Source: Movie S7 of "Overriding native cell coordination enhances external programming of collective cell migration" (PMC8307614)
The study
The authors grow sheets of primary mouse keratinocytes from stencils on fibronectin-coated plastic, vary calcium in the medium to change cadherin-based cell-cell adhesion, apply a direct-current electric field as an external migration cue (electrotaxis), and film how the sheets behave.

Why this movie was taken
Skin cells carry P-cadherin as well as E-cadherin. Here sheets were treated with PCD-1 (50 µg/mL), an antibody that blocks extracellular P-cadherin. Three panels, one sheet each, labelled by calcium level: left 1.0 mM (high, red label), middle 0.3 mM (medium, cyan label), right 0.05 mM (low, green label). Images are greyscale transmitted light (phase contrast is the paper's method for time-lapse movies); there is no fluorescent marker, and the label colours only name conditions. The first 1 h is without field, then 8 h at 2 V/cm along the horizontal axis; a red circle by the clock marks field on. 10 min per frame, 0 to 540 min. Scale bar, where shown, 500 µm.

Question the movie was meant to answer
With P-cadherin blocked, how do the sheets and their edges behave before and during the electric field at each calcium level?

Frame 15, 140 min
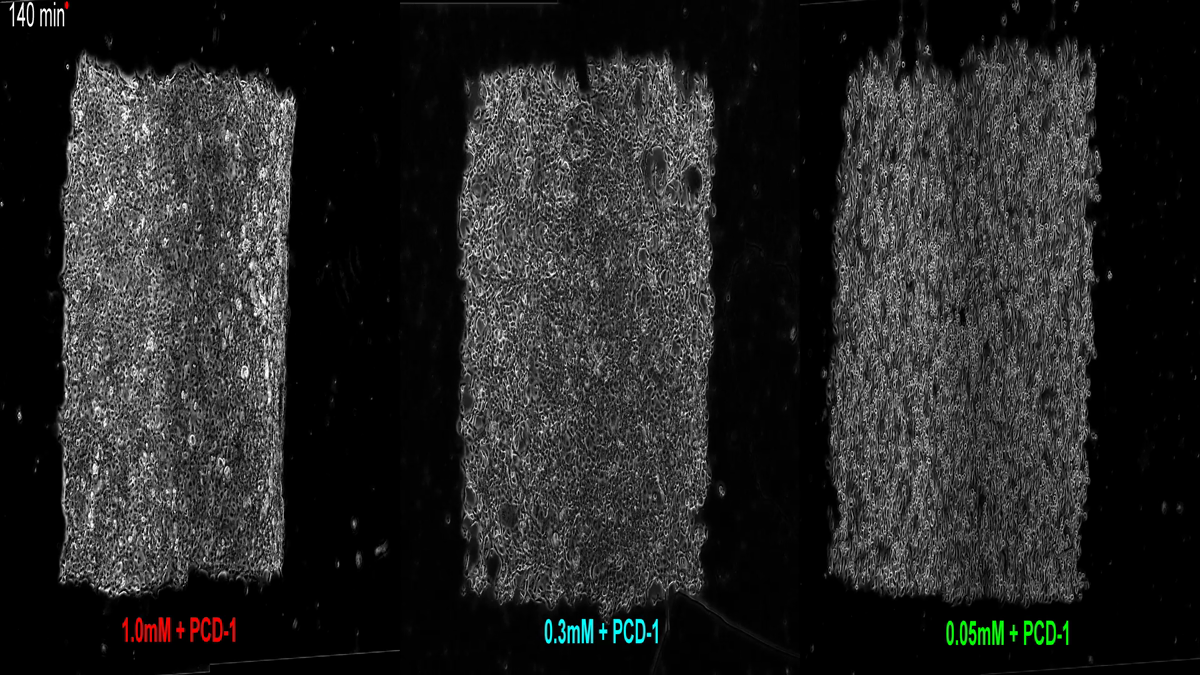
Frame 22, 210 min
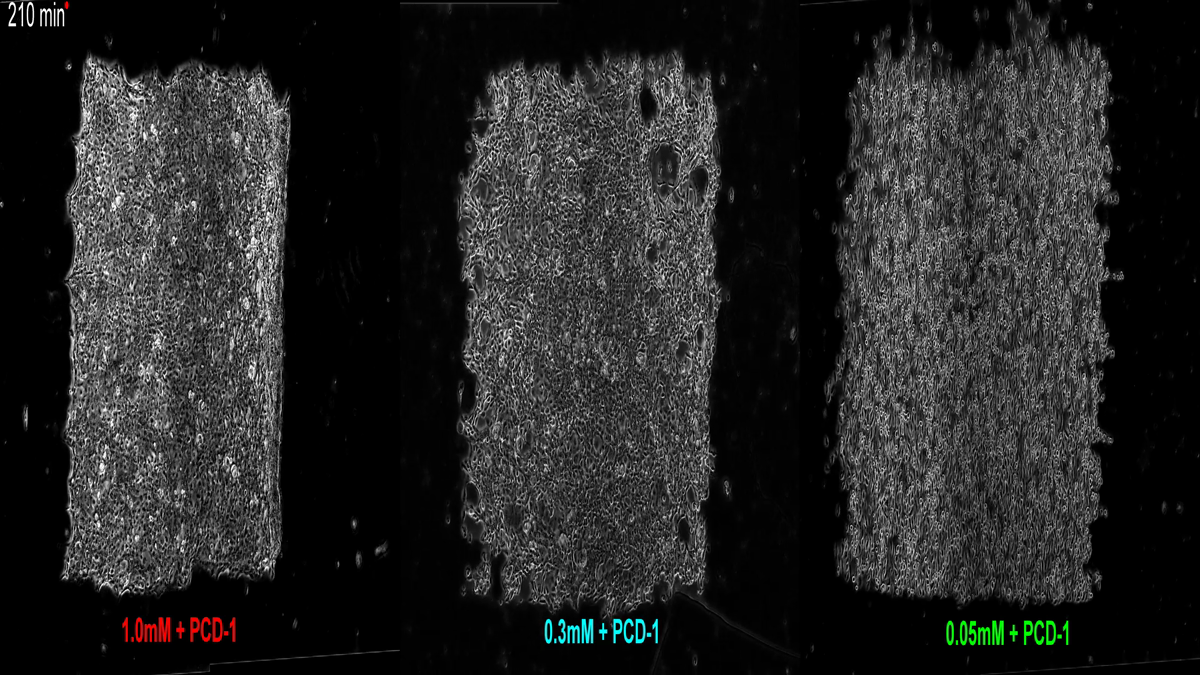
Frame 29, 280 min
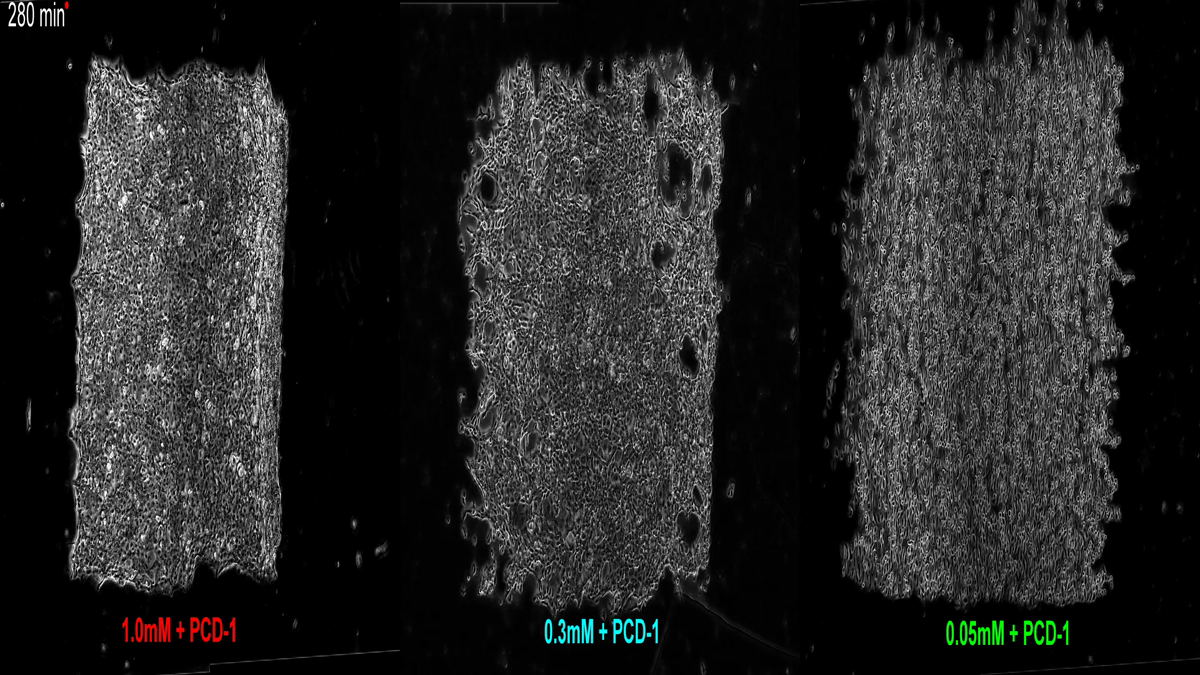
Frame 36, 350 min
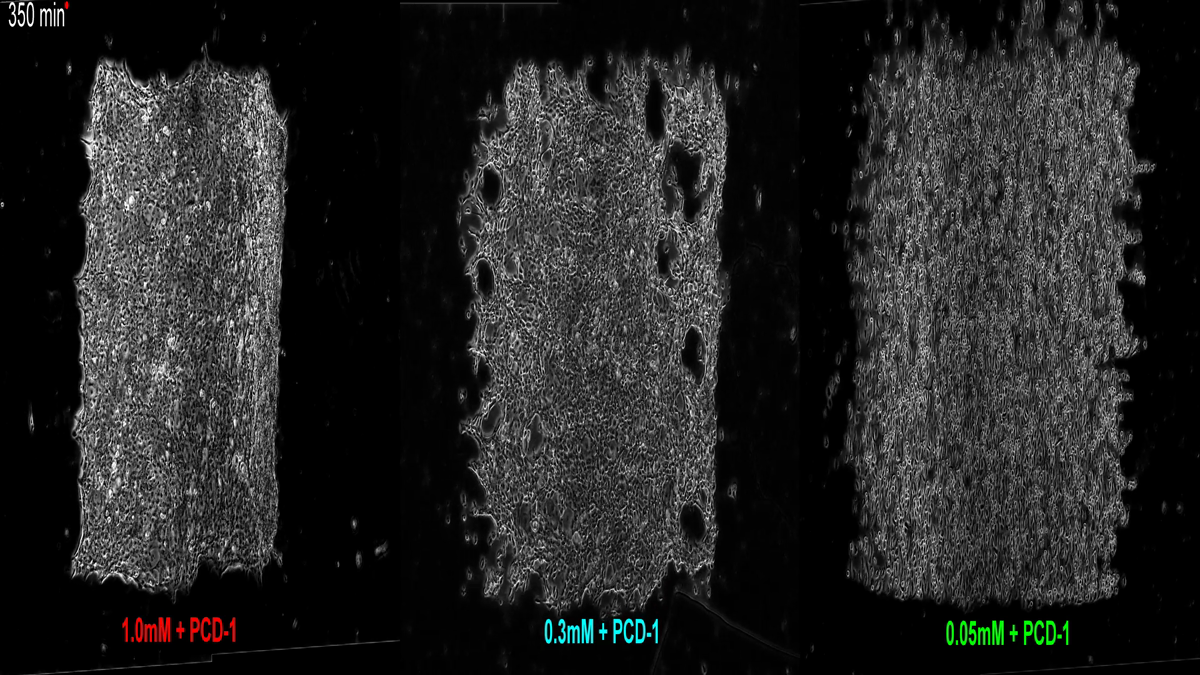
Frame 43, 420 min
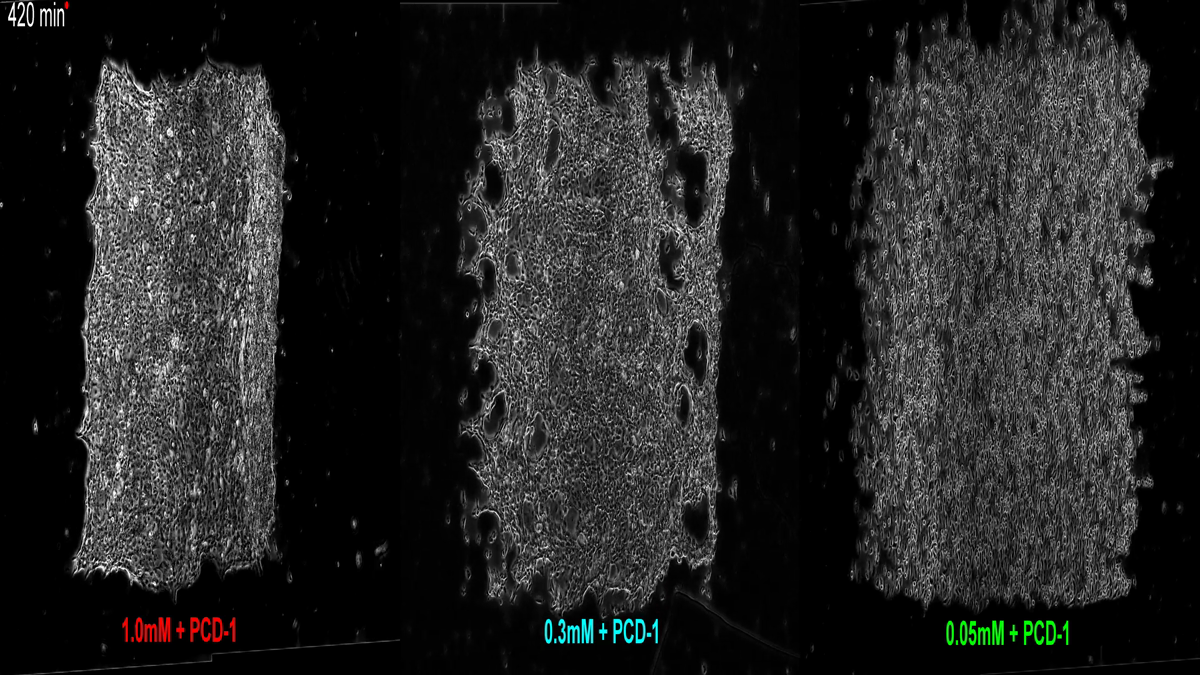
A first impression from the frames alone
Holes open in the zone where the sheet should be compressed. Seen: the interior moves toward a nearly stalled leading border, which should crowd cells there, as it does at 1.0 mM. Instead holes open and grow just behind that border. Simple traction mismatch along the field explains rear tears, not these. Inference: the holes may come from tension across the field, cell loss or extrusion under crowding, local injury, or alternating faster and slower lanes that shear the junctions. The same geometry gives compaction at 1.0 mM and rupture at 0.3 mM.

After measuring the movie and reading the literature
Holes open around flat patches behind moving front
In one skin-cell sheet driven by an electric field with P-cadherin blocked, holes opened behind the leading border although that zone as a whole was being squeezed, and most of the holes first appeared as smooth, flat-looking patches that then turned into bare gaps.

What could not be tested comes first: without nuclear, membrane or death labels, and with one PCD-1 sheet at 0.3 mM, neither the cause of the holes nor their dependence on P-cadherin can be established.

A sheet pushed toward a slow border should crowd there. In this one, holes opened instead. Seven distinct front holes appear, all after the field comes on, and enclosed bare area in the front band reaches about 3,200 px2. Meanwhile the front strip as a whole shortens along the field in 85-95% of rows. The observation therefore stands.

The comparison with 1.0 mM needs softening. Between 40 and 8 px behind the border, early speed falls from 1.02 to 0.06 px/frame at 1.0 mM + PCD-1, but only from 1.10 to 0.85 at 0.3 mM + PCD-1 (frames 14-22). The sheet that perforates is the less squeezed one. Untreated 0.3 mM tissue is squeezed more (1.86 to 0.56) and has no lasting front holes.

Locally the picture is mixed. Before opening, tissue was converging along the field at three of six measurable holes and extending at three. So ordinary tearing fails as a general account but fits half. Tissue extended across the field at five of six in the last four frames; the top hole did the opposite. Further back the signal fades: four of five at 5-10 frames, one of four at 9-14, none of two at 15-22. Much of it may be the growing patch pushing its neighbours, so I no longer treat sideways tension as the likely driver.

What the first reader missed is a stage before the hole: a smooth grey patch with a bright rim that enlarges and then turns black, also at the rear, where the sheet is stretched. Texture is unusually low just before opening at five of six holes, but eight frames earlier at only one of six. Two front patches seen before the field both became holes, against 27 of 195 grid positions; later patches did so 3 of 4 and 2 of 4 times. That is suggestive, not proof, and the patches may be early holes instead of unusual cells.

The paper does not describe the holes. It says P-cadherin block sometimes worsened undesirable phenotypes and plots bulk speed and edge displacement. Sheet rupture is known elsewhere. Left as new is the setting and the flat-patch stage, in one sheet.

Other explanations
(1) Ordinary along-field tears (front side outruns rear side): fits 3 of 6 front holes (frames 18, 35, top), fails 3 of 6; about 30% as a contributor, so not excluded. Fits the rear zone. (2) Lanes shearing past one another: last 4 frames, >=95th percentile at 1 of 5 front holes; about 10%. (3) Cell death or extrusion: about 30% as a contributor; damage lies along the front border in S3 and Fig. 3A without PCD-1; untestable here. (4) Local pre-existing defect or injury: about 40%; the two pre-field sites could be seeding flaws and not flat cells. (5) Focus or display artefact: <3%; holes reach background grey, have bright rims and persist for hours.

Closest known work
Nearest: PMC11525174 (opened, passages): suspended MDCK monolayers crack along junctions, mostly from free edges, some in the bulk; calyculin makes holes appear and merge. Same: holes in a sheet. Differs: no substrate, no field. PMC13469578 (opened, passages): simulated holes at defect pairs with positive velocity divergence; none at high friction. Same: divergence at a hole. Differs: theory, no cue. PMC10925272 (opened, passages): electrotaxing MDCK sheets have edges slower than bulk; no holes in those passages. PMC8307614 (opened): source, edge retraction. PMC11378474, PMC13370384: abstracts only. Left as new: holes through a flat-patch stage in the net-compressed front band of an electrically driven, PCD-1-treated keratinocyte sheet, n = 1 sheet.

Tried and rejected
My first version claimed cross-field opening at 'all six' holes and along-field convergence at four of six; both counts included a bottom-edge bay (691,584) and left out the top hole. Corrected to 5 of 6 and 3 of 6. Cross-field tension as driver: lowered because the extension mostly fades more than 10 frames before opening. First local control set (2 rows per front hole) was replaced by 54-189 overlapping positions; the top hole still has only the small set. Script failure in a check. Event list contains re-detections and edge bays. Grey-area percentages depend on threshold and were not used as cell counts.

